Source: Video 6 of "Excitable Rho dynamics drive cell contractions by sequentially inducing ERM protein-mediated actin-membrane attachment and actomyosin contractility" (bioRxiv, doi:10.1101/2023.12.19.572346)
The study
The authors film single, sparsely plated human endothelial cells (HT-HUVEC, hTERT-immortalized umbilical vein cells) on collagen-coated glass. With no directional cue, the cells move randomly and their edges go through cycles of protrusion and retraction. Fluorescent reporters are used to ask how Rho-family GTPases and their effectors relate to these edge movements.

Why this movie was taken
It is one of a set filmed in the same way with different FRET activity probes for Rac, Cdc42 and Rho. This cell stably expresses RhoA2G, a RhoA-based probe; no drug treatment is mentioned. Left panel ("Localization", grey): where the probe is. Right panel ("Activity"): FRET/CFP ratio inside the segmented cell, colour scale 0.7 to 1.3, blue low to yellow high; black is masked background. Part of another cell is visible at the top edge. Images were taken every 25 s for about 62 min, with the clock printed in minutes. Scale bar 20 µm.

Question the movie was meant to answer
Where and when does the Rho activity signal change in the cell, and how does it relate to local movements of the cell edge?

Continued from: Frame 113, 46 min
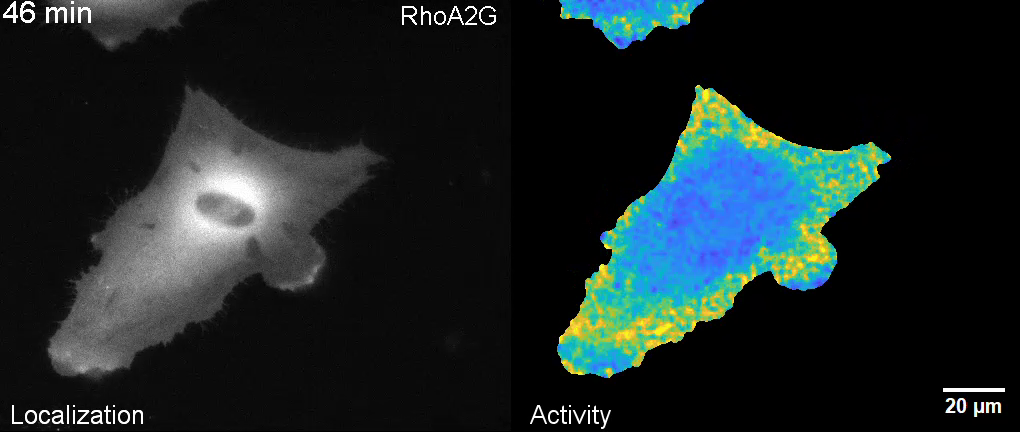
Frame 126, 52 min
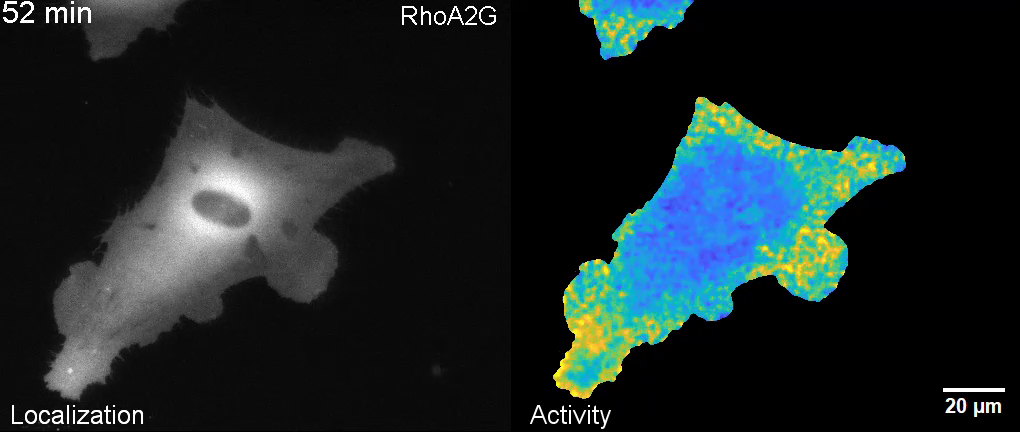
The arm pointing away from the neighbouring cell is becoming a narrow tail again, while new protrusions form along both its sides. Its tip gains about 8 µm, half of it by 48 min and the rest by about 50 min, as the ruffles and low-RhoA cap fade, so thinning may contribute. An active rim then appears, the tip almost stalls and the arm narrows, with RhoA activity concentrating at its neck from about 50 min, where ROCK–myosin contraction is probably tightening.

On the arm's outer shoulder, RhoA activity dips around 48 min; a bulge with a low-ratio corner emerges by 50 min, gains about 7 µm and fills with activity while advancing. Along the concave margin, the active band fades before a small, low-RhoA bud appears near 52 min. Both fit renewed protrusion after RhoA declines.

The former finger and the broad lobe each advance about 4–5 µm. RhoA activity rises toward the former finger's edge as its ruffle fades, so thinning may again add to that rise. The broad lobe advances without such a rise: its activity stays moderate and its leading edge dips slightly. The corner nearest the neighbour, still active, draws in about 3–4 µm.

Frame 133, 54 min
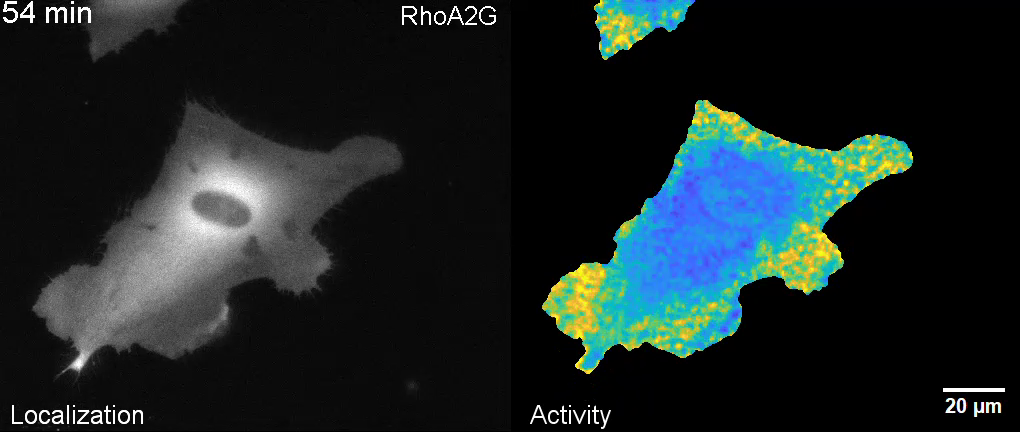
The arm now collapses from a tail into a thin, tethered stalk, while new protrusions spread on both sides of its base. Its sides close in first, narrowing it from roughly 18 to 5 µm with its end almost in place. The end then recoils about 8 µm, mostly in the last minute, trailing fibres. RhoA activity along its rim fades as it narrows, so contraction again outlasts peak activity, although the compacted, probe-bright stalk probably also reads low through thickness.

The outer shoulder advances about 7 µm as RhoA rises to some of the cell's highest levels, reinforcing that active RhoA is compatible with protrusion.

The concave-margin bud broadens into a lobe, gaining up to 10 µm. RhoA activity builds behind it and reaches parts of its edge; the remaining low-ratio rim overlaps a ruffle.

The former finger, highly RhoA-active while advancing, now turns spiky and draws in by 3–5 µm, so activation again precedes retraction. The broad lobe's tip rounds out by about 3 µm.

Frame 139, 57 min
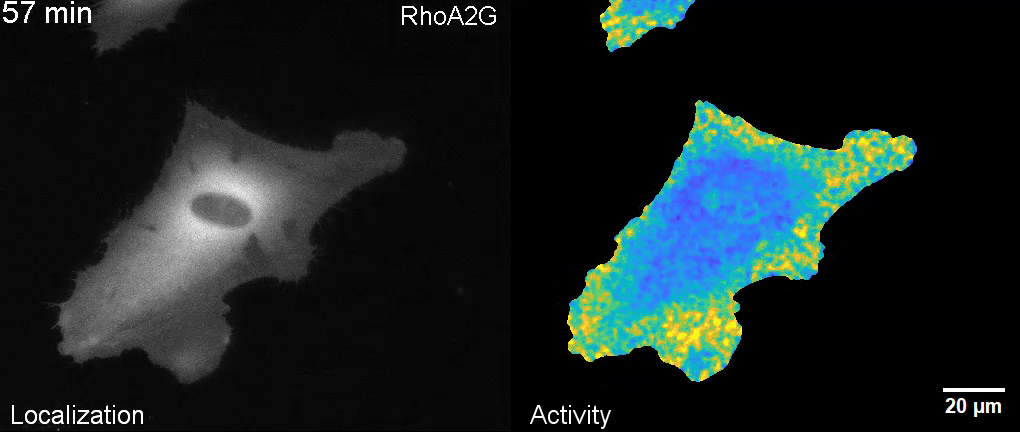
The outer shoulder now switches from protrusion to contraction, after several minutes of rising RhoA activity. It holds its furthest edge until about 55 min, with activity concentrated in a band just behind the margin. It then turns pointed and spiky and draws in by about 8 µm, roughly half of that in the last half-minute, as the band weakens. RhoA again leads retraction, and ROCK–myosin tension probably finishes the pull.

The tethered stalk shortens by about 6 µm and is absorbed by 56 min. Its low-ratio interior goes with it, while a probe-bright knot fades a little later, in keeping with a thickness contribution.

The concave-margin lobe advances about 7–8 µm at its tip. RhoA activity fills its centre and the side facing the former finger, where the ruffle and low-ratio rim disappear together. A smaller low-ratio patch remains at the advancing tip, partly overlapping a new ruffle.

The former finger retracts another 6–7 µm as its activity wanes. The broad lobe still creeps forward about 2–3 µm as its RhoA activity edges up.

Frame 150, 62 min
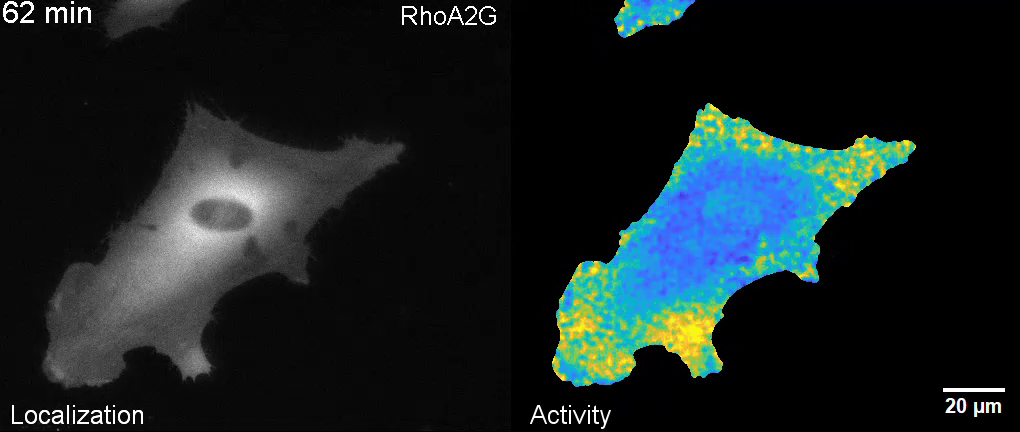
The concave-margin lobe now switches from protrusion to contraction, becoming an anchored tail like earlier lobes. RhoA was already high there while the lobe advanced. Its tip then holds almost in place as the sides close in steadily, narrowing its end from about 22 to 8 µm. RhoA leads this retraction but does not fade: activity concentrates at the base and remains among the cell's highest, where ROCK–myosin is probably still pulling. The low-ratio tip is probe-bright, so thickness may contribute.

The outer shoulder first draws in a further 4 µm or so, then does the reverse. Its RhoA activity reaches a low at about 58 min, and bulges appear from about 59 min. This end gains 5–9 µm, and patchy activity partly returns while it advances; its remaining low-ratio edges partly overlap ruffles.

The broad lobe stays moderately RhoA-active and tapers to a spiky point around a nearly fixed tip, while the former finger shrinks to a weakly active spike. Across the movie, RhoA activity recurs both during protrusion, behind the edge, and before retraction.

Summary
This endothelial cell runs a local cycle at most parts of its edge. Protrusion, probably driven by Rac and actin assembly, often begins with low RhoA activity at the margin. Activity then builds behind the edge and usually spreads toward it while the lobe still advances. Minutes later the margin stalls and retracts, probably under ROCK–myosin tension. Activity sometimes fades before the pulling ends (flank, 23–28 min) and sometimes only as it finishes (broad lobe, 40–44 min).

The broad lobe followed this sequence at 2–10 min. The lobe nearest the neighbour advanced until about 18 min, thinned into an anchored tail and released by 24 min. The flank beside the nucleus protruded from 15 min and contracted from 23 min. The long arm retracted at 32–39 min, re-spread, and collapsed again at 52–56 min. The concave-margin lobe was narrowing at 62 min. Retracted regions sometimes protruded again once RhoA activity fell, as at 13–15 and 38 min. The cycle has exceptions: the broad lobe's notch-side corner withdrew about 10 µm at 12–22 min without a preceding RhoA rise. Opposite ends were never coordinated for long, so no lasting front formed.

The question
The movie answers it partly. RhoA activity changes mainly in the thin periphery. Measured along the whole edge, high activity goes with retraction: the correlation with edge velocity is moderate and negative (about −0.3), for activity measured anywhere from about 2.5 min before the movement to the moment of movement. It turns weakly positive about 5 min after the movement, as expected if RhoA rises in aging protrusions. The relation survives correction for distance from the edge and, in a separate test, for probe brightness. A companion movie with a Rac probe gives the opposite sign, so this is not a general FRET artefact. Two other Rho probes also give a negative sign but with activity slightly after peak speed, so the exact lead should not be trusted. Activation before retraction is clearest at 5–10 min (broad lobe), 21–28 min (flank) and 54–57 min (outer shoulder). Activity within advancing lobes shows at 15, 28 and 46 min; low-ratio rims show at 28 and 46 min. In fibroblasts, RhoA likewise reappears as the edge stalls and stays on during retraction [PMC4766498], and in fibrosarcoma cells high RhoA-GTP precedes retraction [PMC8942371].

Two cautions apply. The steady low centre and high rim may partly reflect cell thickness. Low ratios at ruffles need not mean inactive RhoA, since ruffles of fibrosarcoma cells were found rich in RhoA-GTP [PMC8942371]. One cell, without perturbation, cannot establish causation.

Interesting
1. Tails narrow from the sides while their tips hold, then recoil without a visible RhoA surge (21–24, 36–39, 52–54 min). Adhesion failure under stored tension may set release. The pattern is fairly certain, the cause is not. Imaging paxillin and myosin with RhoA2G, or acutely inhibiting ROCK, would test it.

2. Protrusion restarts at contracted sites after RhoA activity declines (13–15, 38, 58–59 min). Falling RhoA might permit Rac reactivation, or membrane tension might simply ease. I am moderately sure of the order. Imaging Rac and RhoA together, with optogenetic RhoA activation during the decline, would separate these.

3. The nucleus ends within about 2–3 µm of its starting position, although lobes travel many times farther. Opposing lobes may balance traction, or the cell body may be firmly anchored. The small displacement is clear, the explanation a guess. Traction-force microscopy, or laser detachment of one lobe, would distinguish them.

